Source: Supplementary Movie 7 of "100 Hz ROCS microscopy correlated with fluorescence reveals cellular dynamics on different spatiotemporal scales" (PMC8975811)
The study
The authors develop label-free ROCS microscopy, in which a laser beam is swept around all azimuthal directions within each 10 ms exposure and the light scattered back by the cell is summed into one image (about 160 nm resolution, 100 Hz). They apply it, partly alongside fluorescence, to several living cell types.

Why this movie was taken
Two adjacent living MK6 macrophages were imaged by total internal reflection (TIR) ROCS, which lights mainly the outer 0.2-0.3 µm of the cell near the coverslip. This single-panel movie is a magnified region (ROI 3) of the cell cortex. No drug or stimulus is mentioned. The cells carry Lifeact-GFP, but this is the scattering channel, not fluorescence: false colour shows scattered-light intensity, presumably brighter for stronger scattering, and is not specific to actin or any other molecule. The printed clock runs from 0.00 to 5.00 s. Acquisition was 100 Hz, but only about half of the 501 frames in the file are distinct. No scale bar is visible and the scale of this crop is not stated.

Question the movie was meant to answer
Does the scattering pattern in this cortex region change over time and, if so, how and on what timescale?

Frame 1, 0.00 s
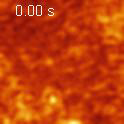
The ventral cortex of a macrophage is a thin layer of branched and bundled actin, crosslinkers and myosin under the plasma membrane, with adhesions, endocytic pits and vesicles embedded in or passing through it. In macrophages generally, filaments turn over within seconds to tens of seconds, motors pull on the mesh, and thermal forces jostle membrane and organelles within milliseconds. The experiment asks which of these rhythms, if any, appear over 5 s in an unstimulated cell. Scattering reports local differences in refractive index and closeness to the coverslip, so it cannot name a molecule, and neighbouring structures can interfere with one another.

At the start the cortex is already uneven. Denser or more closely apposed material probably accounts for the stronger scattering in two patchy areas at opposite corners, separated by a broad, weakly scattering zone. One compact, strong scatterer is partly encircled by a fainter arc. It could be a vesicle, an adhesion-related cluster or a dense actin spot, and the arc may be only an interference fringe. Within the quieter zone, the close-up shows a short oblique streak, perhaps a filament bundle or a membrane fold. One frame cannot show which of these structures are stable.

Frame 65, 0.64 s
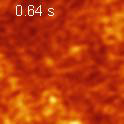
Over this first 0.64 s the cortex keeps its overall layout while its fine texture fluctuates. The two strongly scattering areas, the compact scatterer and its partial arc all hold their places, suggesting that they are anchored in, or confined by, the cortical mesh. The arc's persistence does not tell a real structure from an interference fringe.

The diffuse patch in the quiet zone is by far the liveliest site. Its scattering jumps up and down from one 10 ms image to the next with no carry-over, by nearly twice as much as the compact scatterer's and about five times as much as the empty zone's. Its peak at 0.64 s, like a slightly weaker one at 0.42 s, is one of these jumps and not a lasting change. Motion this fast could be a poorly held membrane patch, or a vesicle rattling in a gap of the mesh, moving slightly toward and away from the coverslip; local actin assembly is far too slow. Other small scatterers vary much less. The oblique streak fades while another faint linear feature becomes clearer elsewhere, so neither is yet a proven stable bundle.

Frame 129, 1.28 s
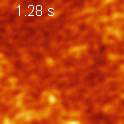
The cortex keeps its framework while individual scatterers fluctuate around fixed sites, as expected of structures held in a flexible mesh. The compact scatterer and its partial arc stay put. The central patch goes on jumping between neighbouring 10 ms images as strongly as before, although its average scattering barely changes. Something there probably still moves faster than the images can follow, so no sequence of brightening and fading can be read from it.

Slower changes lie beside this. A scatterer bordering the quiet zone strengthens at about 0.95-1.1 s, then largely relaxes by 1.28 s. A membrane patch or vesicle that came closer to the coverslip for a few tenths of a second and lifted again would fit. At another edge of the field a site gains scattering gradually through the interval, too slowly to be flicker. The discrete spot beside the compact scatterer becomes less distinct after 0.85 s, and by 1.28 s a continuous band occupies the area nearby; neighbouring material may have rearranged, but transport is not shown. A faint oblique line in the quiet zone keeps reappearing at nearly the same place until 1.17 s, modestly favouring a real bundle or membrane fold.

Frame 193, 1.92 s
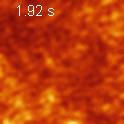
The cortex is still rearranging locally, and the slower changes are now clearer than the flicker. The compact scatterer stays within about its own width but is weaker from about 1.65 s, when its contrast with the partial arc also falls. It may have lifted slightly from the coverslip, or its interference with neighbouring material may have changed. The band beside it reaches toward the scatterer by 1.60 s, then breaks into separate patches by 1.92 s, without proven transport.

In the quiet zone, one small round scatterer seems to become an oblique streak, clearest at 1.81 s. The original scatterer keeps its strength while a second one rises beside it, so this looks like two close structures and not one that stretched. Sites at two other edges of the field also gain scattering gradually from about 1.6 s. Several separate parts of the cortex are therefore probably coming closer to the coverslip, or becoming denser, over a few tenths of a second. The central patch grows weaker on average and its jumps shrink a little, as if whatever moved there were becoming better held or lifting away; no period is evident in its fluctuation.

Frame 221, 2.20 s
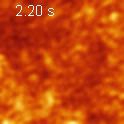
The cortex keeps its scatterers in place while their strength and shape change over tens to hundreds of milliseconds, which fits structures held in a soft, crosslinked mesh. In one strongly scattering area a scatterer peaks near 2.05 s and is weaker again by 2.20 s. The scatterer bordering the quiet zone has not regained its early strength relative to the field, so its weakening is not yet shown to be reversible.

That scatterer changes shape: it broadens to one side at about 2.06 s, then elongates by 2.15-2.20 s, with its core shifting by much less than its own width. A tethered vesicle or membrane fold tilting, or shifting interference with close neighbours, could explain this; directed transport is not shown.

Two sites at other edges of the field go on gaining scattering, so their slow strengthening has now lasted more than half a second and is not flicker. The oblique streak varies in contrast but stays at its site and angle in every sample, as two close, anchored scatterers or a fold would. The central patch jumps only about half as much as at the start.

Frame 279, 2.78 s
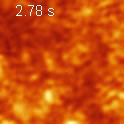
The cortex now shows slower local remodelling on top of its flicker, as some sites gain scattering and others lose it over about half a second. The strong scatterer bordering the quiet zone contracts from an elongated form into a compact, stronger spot by 2.59 s and stays so, perhaps as a tethered vesicle or membrane patch settles closer to the coverslip. Its peak also creeps by about a third of its own width, while a small scatterer further into the quiet zone does not move. The whole field has therefore not drifted; local movement of the cortex, or an uneven strengthening of one side of the scatterer, could shift the peak.

In the opposite strongly scattering area, a discrete spot weakens and stretches from 2.30 s and is lost by 2.68 s while its neighbour persists. It may have lifted out of the evanescent field, or its interference may have changed. These opposing changes cannot come from a uniform illumination shift.

Streak-like scatterers along another edge of the quiet zone grow stronger overall; bundled filaments or membrane folds are possible. The central patch fades and re-forms as a broken ring by 2.78 s, too recent to call stable. The oblique streak varies in contrast but keeps its site.

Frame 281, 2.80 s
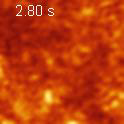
The cortical framework does not visibly rearrange over these 20 ms, so the mesh and what it holds stay put at this timescale. Nearly the whole field dims by 2.80 s, mostly in the last 10 ms, across strong and weak scatterers alike. A shared change in illumination or display is the simplest cause. A whole patch of membrane lifting together would also lower scattering, but so uniform a shift in 10 ms is less likely.

Small local differences remain on top of this dimming. The compact spot bordering the quiet zone keeps its place and shape. In the central patch, the broken ring persists but its separate small neighbour nearly fades, while an elongated scatterer nearby shrinks toward its core. One spot in a strongly scattering area holds its contrast as the material beside it weakens. Thermal jostling by tens of nanometres or shifting interference could do this; filament turnover is probably too slow. None yet exceeds the usual flicker.

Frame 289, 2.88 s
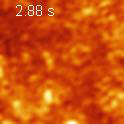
The cortex recovers its scattering while its framework holds still, so the dimming at 2.80 s was transient. Most of the rise comes between 2.85 and 2.88 s and spans strong and weak sites alike, again best explained by a shared change in illumination or display rather than by the whole membrane moving.

Local changes stand out against this. The elongated scatterer near the central patch, which had shrunk to its core, regains its oblique second lobe by 2.83 s, before the general brightening, and keeps it. Its return at the same site and angle suggests an anchored bundle, membrane fold or pair of close scatterers whose one end briefly lost contrast, perhaps through a small height change or interference. In one strongly scattering area, a diffuse patch gains a compact peak from about 2.85 s, too recent to call stable. The broken ring weakens around 2.84-2.85 s, then returns more evenly around its dim centre; it has lasted about 0.1 s, but could still be interference between neighbours.

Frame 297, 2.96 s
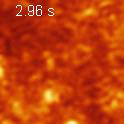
The cortex keeps its framework over these 80 ms while its weaker parts lose contrast. Dimming spreads across much of the field by 2.95-2.96 s, again most simply a shared change in illumination or display, so fading alone is weak evidence here.

Changes in shape are more informative. The broken ring opens: its lower and inner sides fade into the background while one upper arc persists. Its even outline at 2.88 s was therefore brief, which favours several close scatterers, or their interference, over a stable round organelle. The two lobes of the elongated scatterer also separate more clearly but keep their sites, supporting two neighbouring anchored scatterers or a fold that dips between them. The strong compact spot becomes rounder and broader on one side without moving its core far, probably by slight tilting or interference with flanking material.

A peak in one strongly scattering area weakens, partly recovers, then flattens into an elongated patch, consistent with fluctuation rather than lasting assembly.

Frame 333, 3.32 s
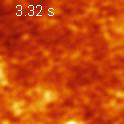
The cortex swaps strong sites over a few tenths of a second: some structures are lost while others build up. A cluster at one outer edge strengthens steadily through the interval and becomes one of the strongest sites in the field by 3.32 s, probably as membrane or denser material settles against the coverslip. Meanwhile the two-lobed scatterer stays clear until about 3.15 s, then its longer lobe fades and is almost gone by 3.32 s, although much of the field has brightened again. The smaller lobe, strongest near 3.15 s, remains in place more weakly, which favours two separately held scatterers over one rigid bundle. The lost one may have lifted from the coverslip or changed its interference; disassembly is possible but not shown.

The broken ring's last arc fades by 3.20 s, while a small spot appears at its edge by 3.14 s and fluctuates, further weakening the idea of a round organelle. Deeper in the quiet zone another small round scatterer emerges over the same period. An oblique line across the zone's border links patches at 3.20-3.26 s, then fragments, so it may be a passing alignment or fold.

The compact strong scatterer keeps its site but loses contrast from about 3.22 s as flanking material strengthens, probably from small height changes or shifting interference.

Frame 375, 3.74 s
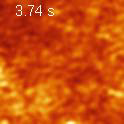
The cortex is remodelling several of its strongest sites. The compact scatterer bordering the quiet zone goes on weakening almost continuously, and by 3.74 s a broad area of small, weaker peaks has replaced it, the strongest of them to one side of the old core. Part of the early loss is shared, since much of the field dims until about 3.46 s, but the compact peak does not return when the rest recovers. Its settled state therefore lasted under a second. A membrane patch or vesicle may have lifted or tilted, or a cluster of close scatterers may have lost constructive interference; dispersal of material is possible but not shown.

Other sites gain. At one outer edge the growing cluster reaches its peak near 3.6-3.7 s. At another edge a weak site beside a persistent scatterer regains strength at about 3.55 s, so the pair reads as an oblique bar. That site was already strong before 2.8 s, so this looks like a fixed site being used again and not a new bundle. In the quiet zone, fine parallel oblique striping has become prominent. Its spacing is about the width of a single compact scatterer, so interference between many close scatterers is as likely as aligned filaments. A small round scatterer holds its site throughout.

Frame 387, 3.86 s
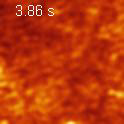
The cortex keeps its framework over these 120 ms, so the mesh still confines most of what it holds. The whole field loses scattering after 3.78 s and is dimmest at 3.86 s, by nearly the same proportion over strong and weak sites. A shared change in illumination is the simplest cause, so fading alone says little about the cell.

One change goes against it. A scatterer at the edge of the quiet zone gains scattering between 3.74 and 3.78 s and holds it while everything around it dims, so something there has really changed: probably a vesicle or membrane patch drew closer to the coverslip, a step of about 40 ms that does not require filament turnover. The area of small peaks left by the compact scatterer does not regain a single core.

The fine parallel striping of the quiet zone becomes more regular in direction. It extends across the zone as if many membrane folds or filaments shared one alignment, but its spacing near the resolution limit keeps interference fringes a strong alternative. A neighbouring rounded spot becomes oblique again by 3.78 s, so its rounding was brief. The oblique bar keeps its site and angle, favouring an anchored fold, bundle or pair of close scatterers.

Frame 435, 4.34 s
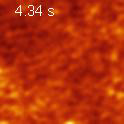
The cortex again holds its framework while a few sites change for longer than a single flicker. The compact scatterer at the edge of the quiet zone keeps strengthening, is strong and rounded from 4.02 until about 4.18 s, then lengthens and weakens by 4.34 s. Counting its earlier rise, it has been strong for about half a second. This matches a tethered vesicle or membrane patch that approaches the coverslip and begins to lift away, though changing interference could do the same. Part of the final drop is shared, because the field brightens at 4.26 s and dims again.

The oblique bar at the border reads as two spots by 4.34 s with their sites kept, favouring two close, separately held scatterers over one rigid bundle. A patch in the strongly scattering area briefly sharpens around 4.02-4.10 s, then breaks into weaker, obliquely aligned peaks.

Within the quiet zone, one small scatterer fades by about 4.10 s while another emerges elsewhere and persists; no movement between them is visible. The parallel oblique striping is clear until about 4.1 s and then grows fainter, so whatever produces it, aligned folds, bundles or interference between neighbours, lasts only some tenths of a second at full contrast.

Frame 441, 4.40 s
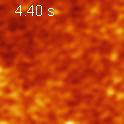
The cortex holds its framework over these 60 ms, while its faint, fine structure changes within tens of milliseconds. The field dips at 4.38 s, then brightens at 4.39 s by nearly the same proportion everywhere, again most simply a shared change in illumination.

The clearest local change is in the quiet zone. Its faint parallel oblique streaks are distinct at about 4.36 s, weaken, and by 4.40 s blend into a diffuse patch with about half their earlier strength. Because the loss spans both the dip and the recovery, the shared brightness change does not explain it. A similar loss lasting a single 10 ms image came at 4.33 s, so this is flicker and not the streaks being dismantled; actin bundles would hardly disassemble and return so fast. Small membrane undulations or shifting interference between close scatterers fit better, and the first could carry bundles with it. A weak scatterer nearby emerges by 4.37 s and is slightly stronger at 4.40 s, too recent to call stable.

The two neighbouring border spots keep their sites and separation, supporting separately held scatterers.

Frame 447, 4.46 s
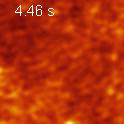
The cortex keeps its framework over these 60 ms, while faint linear texture returns to the quiet zone. Oblique streaks re-emerge from the diffuse patch from about 4.43 s and are strongest at 4.45-4.46 s, close to their earlier site and angle. Their loss around 4.40 s was therefore a drop in contrast lasting about 30 ms. An anchored bundle or fold that shifts slightly in height would blur and return in this way, as would interference fringes, so the return shows that the arrangement of scatterers survived but not what they are.

Much of the field dims by 4.45-4.46 s, probably a shared change in illumination. The streaks gain contrast as the field dims, so their return is not part of that shift. One compact patch in the strongly scattering area flattens into its surroundings from about 4.44 s, while two close scatterers between that area and the quiet zone blend into a short bar without leaving their sites. Small height changes or shifting interference fit both. The strongest compact scatterers stay put, so confinement by the mesh still holds.

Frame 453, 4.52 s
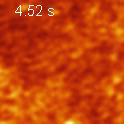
The cortex keeps its framework while a border site next to one compact scatterer gains scattering over a few tens of milliseconds. A diffuse neighbour there is already visible by 4.48 s, then sharpens into a strong, rounded spot by 4.52 s, while the compact scatterer stays in place but becomes less sharply peaked. Both are present together, so the first has not simply moved to the second site. A vesicle or membrane patch tilting or settling closer to the coverslip could do this, as could interference between the pair; new actin assembly is probably too slow to be the main cause.

Much of the field, including the quiet zone, also brightens, with a dip at 4.49 s, most simply a shared change in illumination or display. The quiet zone's faint streaks keep their site and angle, modestly favouring an anchored fold or bundle, although a fixed interference fringe would also persist. The short bar broadens toward one side without leaving its site.

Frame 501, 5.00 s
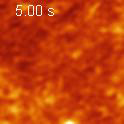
The cortex ends the recording with its framework intact but several sites reorganised over a few tenths of a second. At one outer edge, a spot draws out into an oblique streak by 4.60-4.68 s and keeps that form to the end, perhaps a fold or bundle lying flatter against the coverslip. In the quiet zone, the weak scatterer beside the old central patch strengthens and becomes compact by about 4.7 s without moving. The border scatterer that was strongest near 4.1 s fades gradually and is gone by 4.84 s, while another emerges nearby by then and stays; no movement links them. A patch in the strongly scattering area sharpens by 4.84 s. Near the site of the lost compact scatterer, scattering partly recovers from about 4.7 s as a weaker spot.

The quiet zone's oblique streaks weaken, leaving a few faint lines.

Over 5 s, then, flicker within tens of milliseconds is real but small; its strongest case was the central patch during the first second or two. Most of the change is slower: structures strengthen, fade and shift over roughly 0.3-1 s, with no clear period. Height changes and interference suit the flicker. The slower part overlaps the times of motor pulling and membrane trafficking and may include actin turnover, but scattering cannot separate them.

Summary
The macrophage's ventral cortex behaves like a soft, crosslinked mesh that holds scatterers near fixed sites while they strengthen, fade and change shape. From 0.00 to 5.00 s it keeps a weakly scattering zone between stronger areas. Most of the change is slow: sites rise and fall over roughly 0.3-1 s. Faster flicker is small nearly everywhere, except at one patch in the quiet zone, which in the first second or two jumps between 10 ms images and later calms.

The prominent compact scatterer is elongated at 2.20 s, compact and strongest from about 2.5 to 3.2 s, and replaced by weaker peaks by 3.74 s; a weaker spot lies near that site at 5.00 s. An edge cluster builds from about 2.8 s, peaks near 3.6-3.7 s and fades. A border scatterer rises from 3.74 s, peaks near 4.1 s and is gone by 4.84 s. A two-lobed scatterer loses its longer lobe between 3.15 and 3.32 s. Fine parallel striping crosses the quiet zone, clearest at about 3.6-4.1 s. Field-wide brightness changes, as at 2.80 and 3.86 s, have nearly the same proportion everywhere, and both neighbouring cells flicker together in the wider recording, so they are most simply illumination. Height changes and interference are probable causes of flicker; actin turnover and myosin pulling may contribute to slower changes, but neither is identified.

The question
Yes, the scattering pattern changes over time, by local changes in strength and shape at sites that mostly stay put, with limited creep of a few. The changing part of the pattern stays about 84% correlated after 0.1 s, half after 0.5 s and hardly at all after 1 s. Changes faster than about 0.1 s carry only about a tenth of the variance, part of which is camera and compression noise. The overall layout lasts longer: patterns 4 s apart still correlate at about 0.6. No narrow frequency stands out. I found no repeated images, so the sampling is 10 ms; the central patch has no memory even at that step, so some motion is faster still. In earlier ROCS work on macrophages, such shifting intensity patterns were attributed to reorganisation of the actin cortex, partly overlaid with speckle (PMC4964612). An unknown scale and interference prevent assigning distances, molecules or forces here.

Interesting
First, the central patch fluctuates about five times more than the empty zone early on, then calms as its average scattering falls. A vesicle or membrane patch that was loosely held and then became held or lifted away would do this. Confidence in the flicker is high, in the cause low. Faster ROCS with a membrane or vesicle marker would test it.

Second, several strong scatterers creep by about half to one of their own widths, largely in a shared direction, over 2-5 s: the compact one (0-3 s), one cut by the crop edge (0-5 s) and one in the opposite area (0-2.7 s). Small scatterers in the quiet zone do not follow, so whole-field drift alone does not explain it. Slow, uneven cortical flow is possible, but changing shape could mimic it; confidence is moderate. Tracking against fixed beads, with and without blebbistatin, would help.

Third, some sites are used again: one half of the oblique bar is strong before 2.8 s, weak near 3.1-3.3 s and strong again from 3.55 s, and a weak spot returns near the lost compact scatterer. These could be adhesion or endocytic sites that repeatedly hold membrane close to the coverslip; confidence is moderate for the bar and low for the spot. Paxillin or clathrin markers, and ROCS at a second penetration depth, would separate reuse from interference.

